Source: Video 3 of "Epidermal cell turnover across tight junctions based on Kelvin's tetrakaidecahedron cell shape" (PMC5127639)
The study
Epidermal cells move upward and are continually replaced, yet the tight junction barrier is a single honeycomb-like layer in the second layer of the stratum granulosum. The authors image this honeycomb in mouse-ear skin, fixed and live, to ask how the barrier is maintained during turnover.

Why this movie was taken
It is part of the basic live description of the honeycomb. The ear of an anaesthetised transgenic mouse was filmed by two-photon microscopy, with z-stacks at 0.6 µm steps. Green is ZO-1 (a tight junction scaffold protein) fused to Venus, expressed from the involucrin promoter; the green outlines are tight junction polygons. There is one panel. White asterisks mark polygons the authors single out. The clock and sliding yellow pointer run from 0 to 480 min; the interval between time points is not stated, and many file frames are repeats. Scale bar 30 µm. The paper does not identify the bright green specks.

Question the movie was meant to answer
Does the pattern of tight junction polygons change over several hours in living skin, and if so, how, where and when?

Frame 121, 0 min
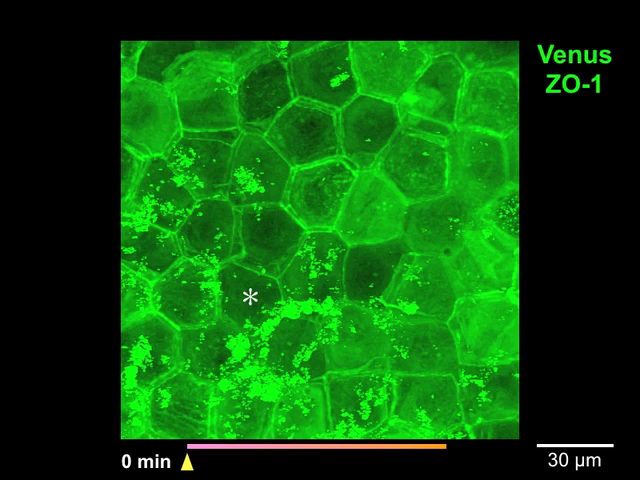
The granular-layer keratinocytes of this mouse ear are sealed to one another by tight junctions, forming a continuous honeycomb that limits leakage between cells. ZO-1 is the scaffold beneath the junction membrane, linking claudins and occludin to actin, so Venus-ZO-1 outlines each cell's sealing belt. The involucrin promoter restricts the reporter to differentiating suprabasal cells. From other work, these cells move up from the basal layer, form junctions in the second granular layer (SG2), then flatten, cornify and are shed. Each departing cell must therefore hand its place in the seal to a successor without opening a gap, and the film asks whether and where polygons change as that happens.

At the start the sheet looks continuous, with mostly five- or six-sided polygons roughly 25 µm across meeting at shared corners. Many borders are single lines, but others run as two parallel lines a few micrometres apart. These could be paired junctions of overlapping cells, perhaps an old and a new belt, though edges at different depths could look similar. The asterisked cell shows mostly thin borders and no second polygon inside it, its lower edge partly hidden by unidentified specks. Diffuse Venus differs between cells, probably reflecting reporter level or depth. One time point cannot show turnover.

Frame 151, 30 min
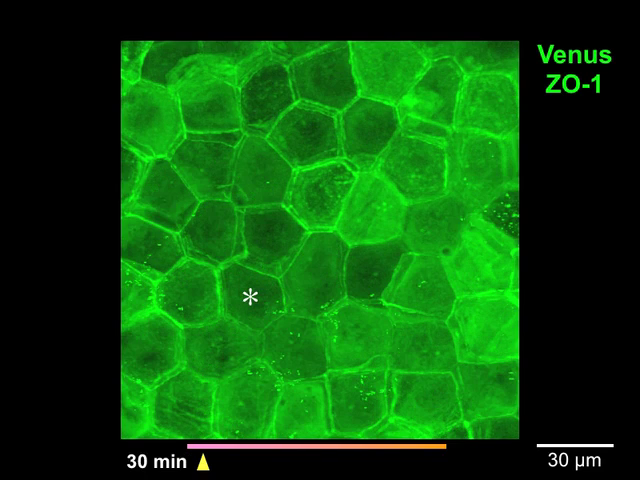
The keratinocytes hold their seal essentially unchanged for these 30 minutes: the same neighbours meet at the same corners, and no polygon appears, closes or swaps a side. Belt shape is therefore stable on this timescale. In cultured epithelial cells ZO-1 exchanges quickly, but in intact mouse-embryo epidermis only about a tenth of it was mobile five minutes after bleaching (PMC3747223), so belts here are probably long-lived structures, anchored to actin and balanced between neighbours.

The paired lines also persist with similar spacing, so they are lasting structures, compatible with two belts at overlapping cell edges but not yet proof of them.

Most of the specks have gone while the borders beneath them are intact, so they were not part of the junctions; their identity remains unknown. The asterisked cell's lower edge can now be traced as thin lines meeting at a corner, giving it a closed outline, still with no second polygon inside. Its left border looks stronger, but specks covered part of it before, so ZO-1 recruitment there cannot be claimed. If turnover is under way here, it has not yet visibly altered the honeycomb.

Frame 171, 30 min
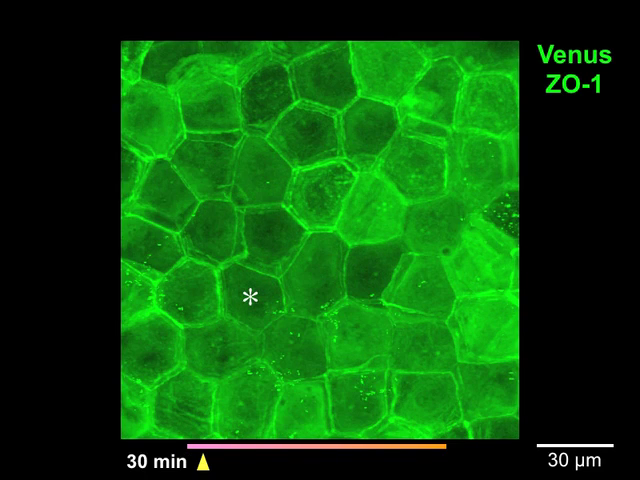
The keratinocytes cannot be said to have done anything new here: the clock still reads 30 min and the honeycomb is the same in every detail, so this is the same time point shown again. It adds no evidence that the seal is stable, and the asterisked cell still has a single closed outline with no second polygon inside it.

The held view does refine one earlier point. Some borders carry three or more roughly parallel Venus-ZO-1 lines rather than two, and the strongly outlined cell near the centre has fainter lines nested just inside its belt, around a granular interior. A simple pair of old and new belts would not explain all of these. Some are probably membrane folds or cell edges at other depths, or ZO-1 outside the working junction. Only a line that later separates and forms its own closed polygon would count as a new belt.

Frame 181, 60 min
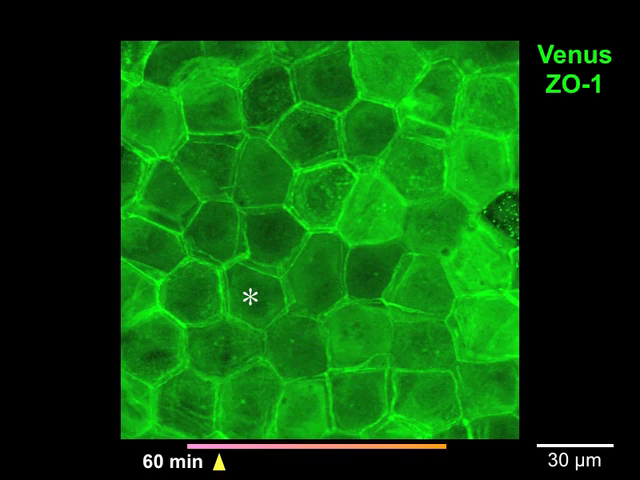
The asterisked keratinocyte is starting to show a second belt. Since 30 min, Venus-ZO-1 lines have come up beside the existing ones on several sides at once: a faint strand about 3 µm inside the left border, a line spreading outward from the right border below its upper corner, and a sharper line along the lower left, where only a faint band lay before. The older lines keep their strength, so a change of focus across the field is a poor explanation. A new junction assembling at a slightly different depth is more likely, although a local tilt of overlapping cells is still possible, and specks had hidden part of the lower right before. The new lines are too faint to follow right round as a separate polygon.

Elsewhere the cells keep their neighbours and corners, with no visible break in the seal. A cell near the reporter-poor one at the tissue's right side has gained a crisper outline and more diffuse signal, possibly also from a depth change. Most remaining specks have gone, leaving intact borders, but they persist in that reporter-poor cell.

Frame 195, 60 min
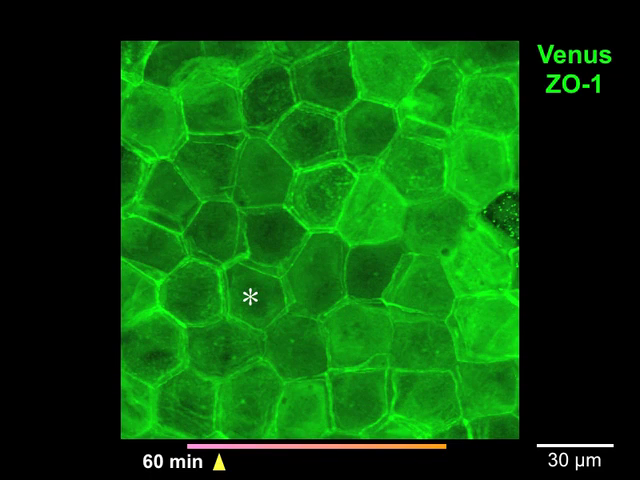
The keratinocytes show no new behaviour, because the clock still reads 60 min and every polygon, corner and speck is unchanged. This is the same time point held, so it says nothing about how quickly the asterisked cell's extra lines are forming.

The held view does show that the doubling extends to the asterisked cell's upper border, which carries two Venus-ZO-1 lines about 3 µm apart. The right-hand pair meets at the cell's upper right corner, but the outer of the two upper lines does not come down to that corner: it ends a few micrometres above it, near a bright patch where it has its own meeting point. A second belt partly beneath or above the first would have separate corners of this kind, although the slanted edges of overlapping cells could look similar. The faint lines still do not form a clearly closed second polygon, so a replacement junction is the likelier reading rather than an observed event.

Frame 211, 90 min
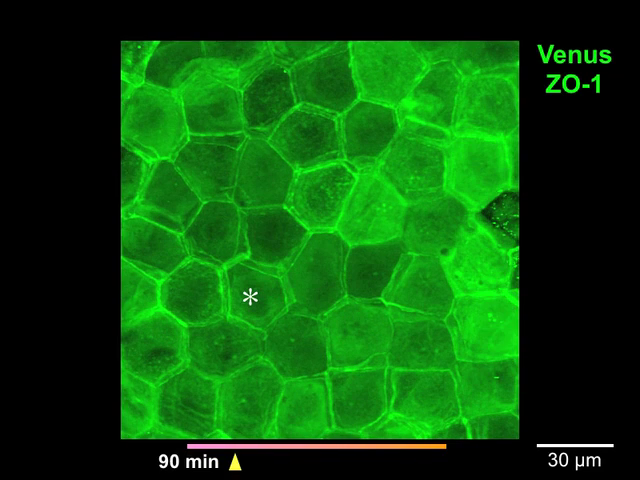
The asterisked keratinocyte now carries a second outline that is close to complete. The lines that were faint at 60 min have strengthened together, and Venus-ZO-1 can be followed along an inner left strand, a sharp lower-left line, the lower right, and the outer right and outer upper lines as a nearly continuous polygon. It sits 2–3 µm to one side of the older polygon, whose lines on the left, top and right are undiminished. In mice with a ZO-1-Venus reporter, new junctions form alongside old ones at slightly lower positions (PMC6565750), so this is probably a successor belt assembled within about an hour while the older seal stays in place. The two outlines run close together along the lower sides and depth cannot be read here, so which cells each belt seals is not shown.

The cell just above the reporter-poor one is changing too: its rim and cytoplasm are brighter, and a fainter strand now runs inside its left border, whose strong line has weakened. ZO-1 may be forming a second belt there, but a rise into the imaged depth would also brighten the cytoplasm. Neighbours and corners are otherwise retained, with no visible gap in the seal.

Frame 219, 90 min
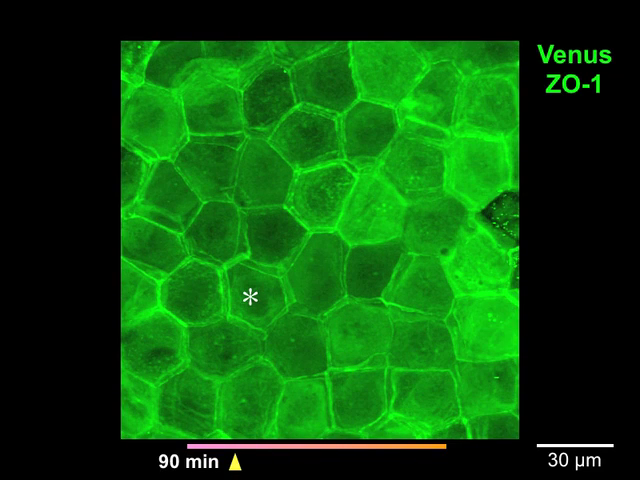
The keratinocytes have done nothing new: the clock still reads 90 min and every border and corner is unchanged, so this is the same time point held. It adds no evidence about how stable the asterisked cell's second outline is.

The held view does show a different kind of doubling nearby. Along the lower border of a pale cell below and to the right of the asterisked one, one Venus-ZO-1 line runs nearly straight while a second bows up into the cell, the two converging toward the ends. Belts under actomyosin tension tend to be straight, so the bowed strand is probably slack: a membrane fold, a cell edge at another depth, or a belt not under full tension. Doubled lines here therefore probably do not all have one cause.

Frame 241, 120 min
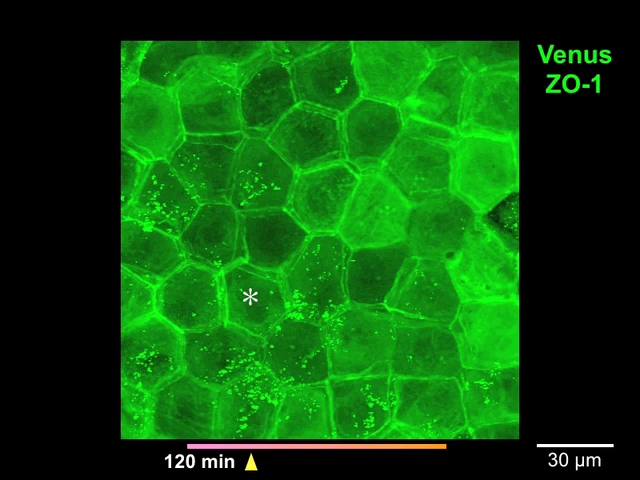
The keratinocytes keep their seal intact, and the asterisked cell's second outline is still strengthening at 120 min. The inner strand on its left has become a bright, continuous Venus-ZO-1 line, now as strong as the older line beside it, while the older line has not faded. More ZO-1 gathering as the new belt matures would look like this, although a better match to the imaged depth could contribute. The upper border remains paired with unchanged spacing. Specks cover the lower part of the right border, so that pair cannot be judged.

In the bright cell above the reporter-poor one, the balance on the left side has tipped: the outer strand, the stronger one at 90 min, is now weak and the inner one clear, as a handover between belts on that side would produce.

The specks have returned within 30 min in patches, several crossing cell borders, while the belts still traceable among them keep their shape. Material inside individual cells, or junctions breaking down, should respect cell outlines, so the specks probably lie at another depth, perhaps in the cornified layer above. Cells have spread about 3% apart in both directions without changing neighbours, more likely from the ear shifting or stretching than from growth.

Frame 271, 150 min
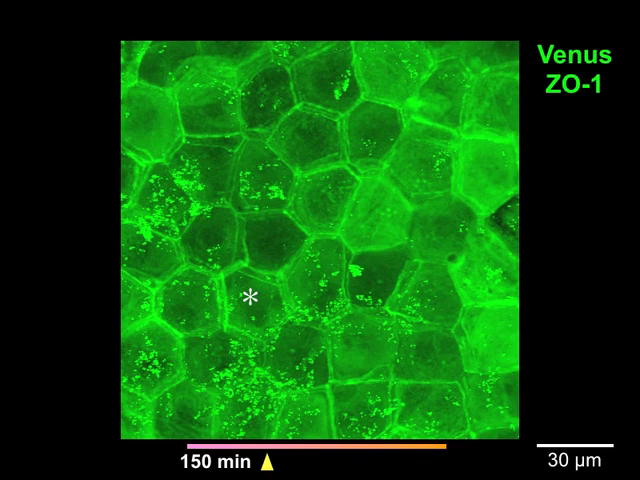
The keratinocytes keep their seal and their neighbours through 150 min, and the asterisked cell's two outlines coexist. Its upper border remains clearly paired, with the two Venus-ZO-1 lines the same distance apart, just under 3 µm, as at 120 min, and two strong strands still run down its left side. A new belt has therefore neither slid away from the older one nor displaced it, and the older one has not visibly been lost. The lower border is fainter and partly covered by specks, so neither line there can be followed now.

The specks have multiplied, mainly by enlarging patches already present at 120 min, with a new clump beside the left edge of a dark cell. Their spread across several cell borders, while traceable belts keep their shape, again favours material at another depth over junction breakdown. Cells across the field have moved about 1% further apart without exchanging neighbours, probably because the ear is still moving or stretching.

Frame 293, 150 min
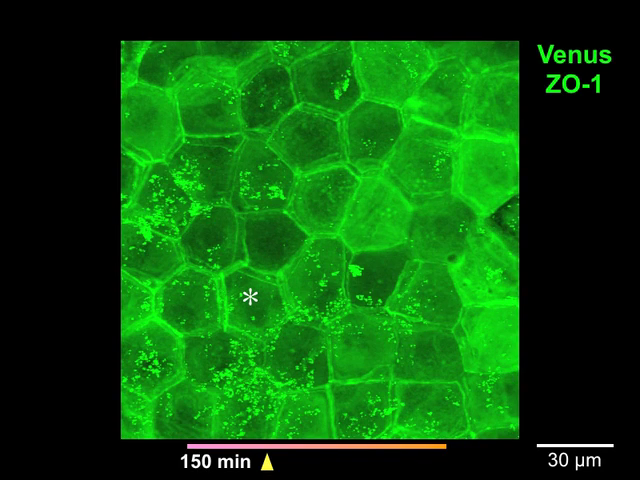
The keratinocytes show no new behaviour, because the clock still reads 150 min and every border, corner and speck is unchanged. This is the same time point held, so it adds no evidence on whether the asterisked cell's paired lines are moving apart.

The held view does show how that pair is arranged. The inner upper line, which is the older of the two and was already there at 0 min, does not run to the corner where the asterisked cell meets the two dark cells above it. It leaves the upper-left border short of that corner and crosses to the right side. The outer line, which came up from 60 min, does run to the corner. The old and new outlines thus have their own corners, a few micrometres apart, as two belts at different depths would; a membrane fold is less likely to come with matching new lines on the other sides. Being newer does not mean lying inside: the later line is the inner one on the left but the outer one at the top and right. Specks hide the lower side, so neither outline can be followed all the way round at this moment.

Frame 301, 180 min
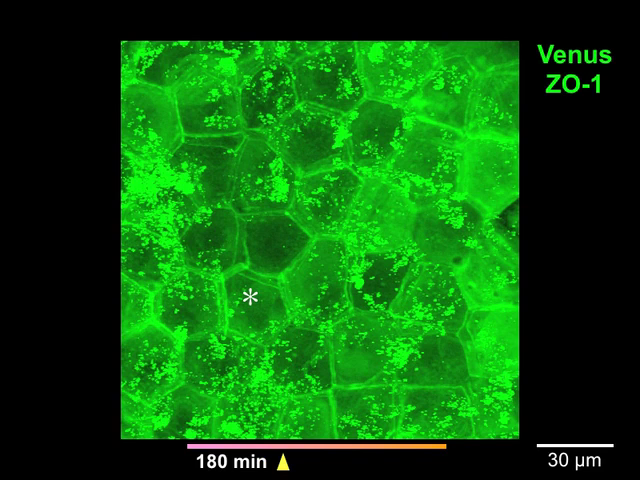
The keratinocytes keep their seal and neighbours wherever it can be traced, and the asterisked cell's doubled junction has held its spacing, with the two upper lines still just under 3 µm apart. With fewer specks over its right border, several Venus-ZO-1 lines can be followed down toward the lower corner, and the inner upper line reaches this bundle. On the left, the later, inner strand is at least as strong as the older one. Doubling that continues round corners fits two belts better than isolated folds, but specks lie over the lower edge, so its lines cannot be followed at this time point.

The specks have spread abruptly over most of the tissue, merging into a dense mass at its left side while largely sparing the asterisked cell and the two dark cells above it. They still cross borders without following them, so the imaged range may now include more of an overlying layer; borders beneath the densest patches cannot be assessed.

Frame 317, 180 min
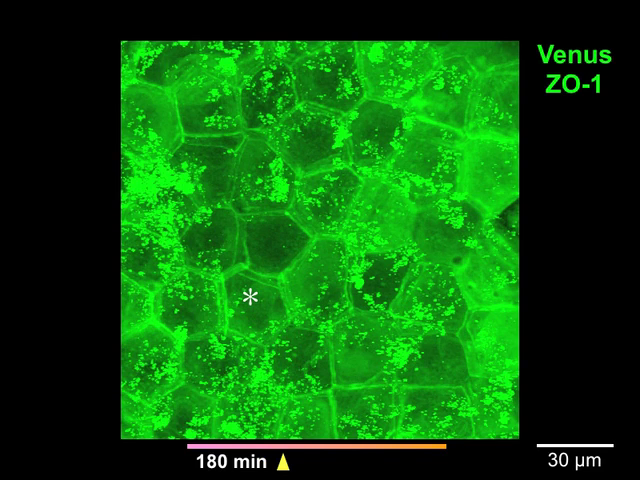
The keratinocytes have done nothing new: the clock still reads 180 min and every belt, corner and speck is unchanged, so this is the same time point held. It adds no evidence on whether the asterisked cell's paired lines are separating or whether the specks are still spreading.

The held view does show that a cell's edge and its sealing belt need not appear together. To the upper right of the asterisked cell, a cell rich in diffuse Venus meets a dimmer neighbour at a step in cytoplasmic signal, with little or no distinct ZO-1 line between them. This contact is probably imaged away from its junction, or the two cells overlap at different depths so that the visible edge is not where they are sealed. Weak junctional ZO-1 is also possible, so the missing line should not be read as a gap in the barrier.

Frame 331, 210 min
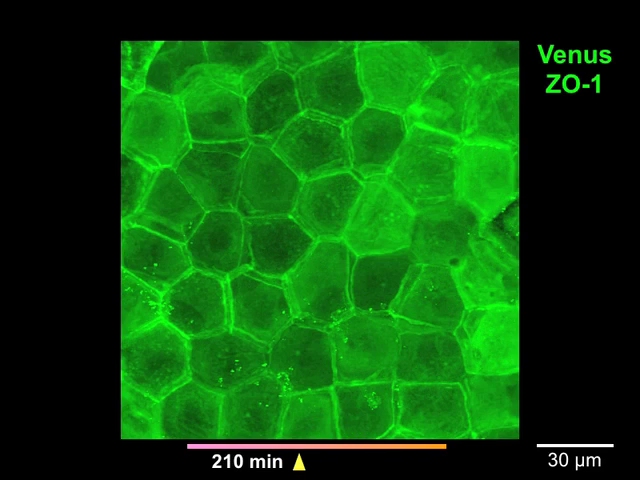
The keratinocytes have kept a continuous seal beneath the specks. Most specks have cleared within 30 min, and where the densest mass lay at the tissue's left side, Venus-ZO-1 now outlines complete polygons. Junctions are unlikely to dissolve and rebuild in register this fast, so the specks were probably material at another depth.

The cell that carried the asterisk, now unmarked, shows both outlines clearly again: the upper pair, two strong parallel lines on the left, several lines down the right, and a bright lower-left line with a weak one beside it. This is the arrangement already present at 90 min, so two belts have coexisted for about two hours with neither lost. The lower-right side is the least distinct, so the outlines cannot be separated there.

In the bright cell above the reporter-poor one, the old outer line of its left side, strong for the first hour, can no longer be separated from the edge of the cell. The ZO-1 of that belt has probably been lost on this side, unless it has left the imaged depth.

Cells have drawn closer by 3–4% without exchanging neighbours, supporting tissue movement over growth as the cause of the earlier spreading.

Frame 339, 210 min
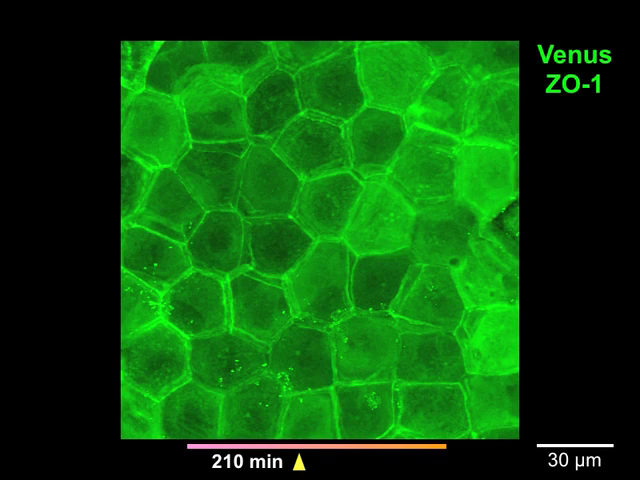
The keratinocytes have done nothing new: the clock still reads 210 min and every belt, corner and speck is unchanged, so this is the same time point held. It adds no evidence on whether either outline of the previously asterisked cell is being lost.

The held view does show that doubling can include a displaced corner. Above the left of the two dark cells, a pale cell has a strong, straight Venus-ZO-1 upper border and a thinner line below it. At its right end, the thinner line meets a short oblique strand, making a corner a few micrometres from the main one. A belt shared by cells at another depth would have such corners, whereas a simple membrane fold need not. Slanted edges of overlapping cells remain possible, and the thin line cannot be followed into a closed polygon, so the cell's seal has not been shown to be changing over.

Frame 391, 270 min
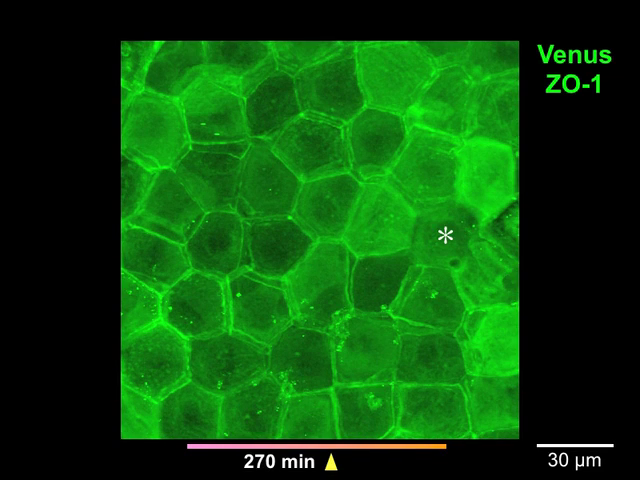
The keratinocytes keep their neighbours and a largely continuous seal through 270 min, and the newly asterisked cell, just beside the reporter-poor one, shows no closed second polygon. Much of its edge appears as a step in diffuse Venus rather than a crisp ZO-1 line, as it did at 210 min. Its belt may lie mainly outside the imaged depth, or carry little reporter; a missing line does not mean an open seal. This gives a baseline against which a newly appearing belt could be recognised.

Two groups of belts are fading. The strong upper borders of the two cells above the asterisked one have become thinner and weaker by 240 min and stay so at 270 min, although the right-hand cell keeps its high diffuse Venus. At the tissue's upper left, next to the left of the two dark cells, a cell's upper-right border has lost about a third of its contrast since 210 min, while the rest of its outline and most neighbouring lines hold. Partial ZO-1 loss from an ageing belt would stay local in this way; a local change of depth could look the same.

The first asterisked cell retains its doubled borders, with neither set clearly lost.

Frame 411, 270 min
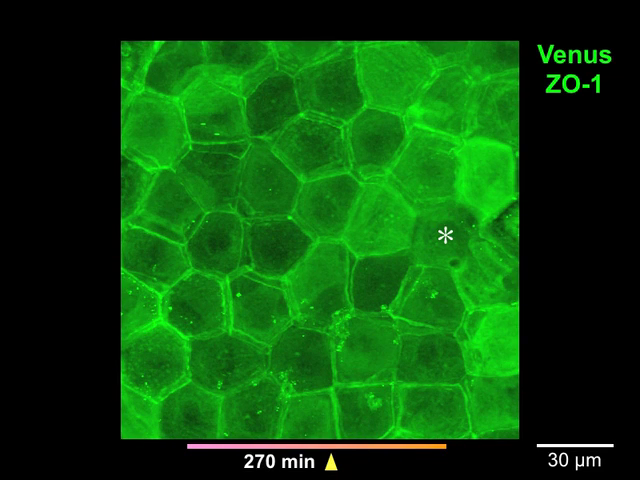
The keratinocytes have done nothing new: the clock still reads 270 min and every belt, corner and speck is unchanged, so this is the same time point held. It adds no evidence on whether the asterisked cell is about to gain a second belt.

The held view does help explain why this cell's outline is so weak. A tight junction has ZO-1 on both sides of the contact, so a reporter-poor cell should still be outlined by its brighter neighbours, as the darker cell to its lower left is along their shared border. The asterisked cell instead meets its brighter left neighbour mostly at a step in diffuse Venus, with only thin line segments along its upper and lower edges. Low reporter in this cell alone is therefore a poor explanation; its belt probably lies mostly outside the imaged depth, although weak junctional ZO-1 cannot be excluded.

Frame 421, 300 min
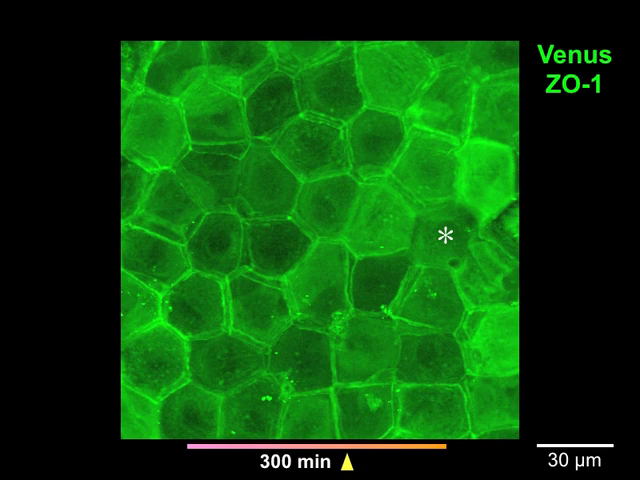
Two neighbouring keratinocytes at the tissue's upper right have gained a much clearer junction between them. At 270 min their shared border was a band of faint, roughly parallel strands, the frayed remains of a line that was single and strong in the first hour; at 300 min it is one strong, straight Venus-ZO-1 line ending near the corner of the very bright cell beside the asterisked one. ZO-1 has probably been recruited there as a new belt segment matured or came under tension. Nearby borders kept their form, so a focus change across the whole field is a poor explanation, but a local tilt bringing an existing belt into the imaged depth could look the same. One side of a polygon renewing its junction is what replacement side by side would look like, though the rest of this polygon has not visibly followed.

The upper-right border of the cell at the tissue's upper left has faded further and is now barely a line. The asterisked cell still has no second polygon and remains bounded largely by steps in diffuse Venus. The first asterisked cell keeps its paired borders, now doubled for hours with neither set clearly lost. A few specks remain over intact belts.

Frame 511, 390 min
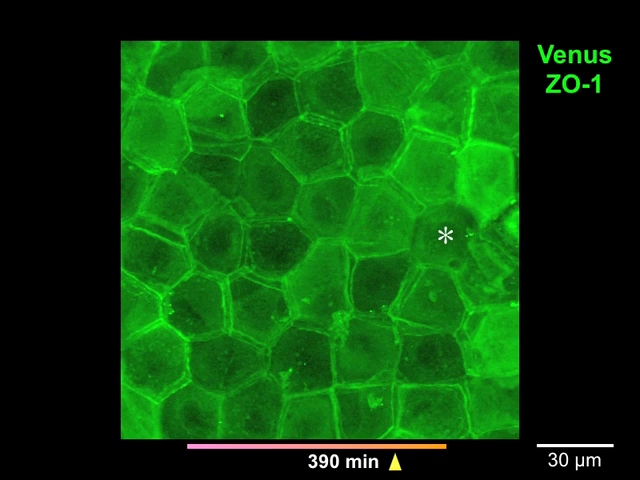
A keratinocyte at the tissue's upper left exchanges part of its outline between 300 and 390 min. Its upper-right belt, a crisp Venus-ZO-1 line for the first hours, is gone by 330 min, and its lower-right belt has fallen to about a third of its former contrast, while finer strands have appeared a few micrometres outside it. The strip of diffuse Venus beyond the lost line was there from the start and now reads as part of this cell. An older, smaller belt giving way to a wider one at another depth fits best; a local tilt is the alternative. The straight belt just above has also lost about half its contrast, and a fainter strand now lies further inside the cell above it. These losses stay local, and no visible hole opens.

The junction that sharpened at the upper right persists as one strong line, with a faint strand beside it, which supports a lasting new belt segment.

The currently asterisked cell is still bounded mainly by steps in diffuse Venus, with no second polygon inside it, so its weak outline has lasted too long to be a momentary focus error. The first asterisked cell keeps its paired borders.

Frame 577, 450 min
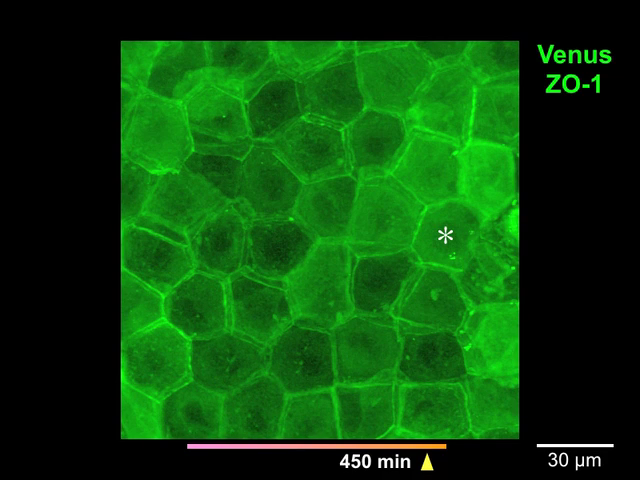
The asterisked keratinocyte gains a distinct junctional outline. It was bounded only by steps in diffuse Venus and faint segments for hours, but by 420 min crisp Venus-ZO-1 lines run along its left, lower and upper sides, and they persist at 450 min. The lines meet existing neighbours' corners, while its right side stays unclear, so a fully closed polygon is not shown. At the top, the new line replaces a fainter one that lay a couple of micrometres further out.

Neighbouring borders barely change, which argues against a field-wide focus shift. ZO-1 may have been recruited as a new belt matured. However, in the same 30 min step the cell's interior brightened, its dark rim vanished, and a small round dark spot present since 0 min near its lower edge disappeared. A dim overlying cell carrying these features may therefore have left, uncovering a belt that was already built, or an existing belt may have risen into view. Gain of a polygon at this cell is seen; whether it was assembled or exposed is not. The surrounding honeycomb stays continuous where traceable.

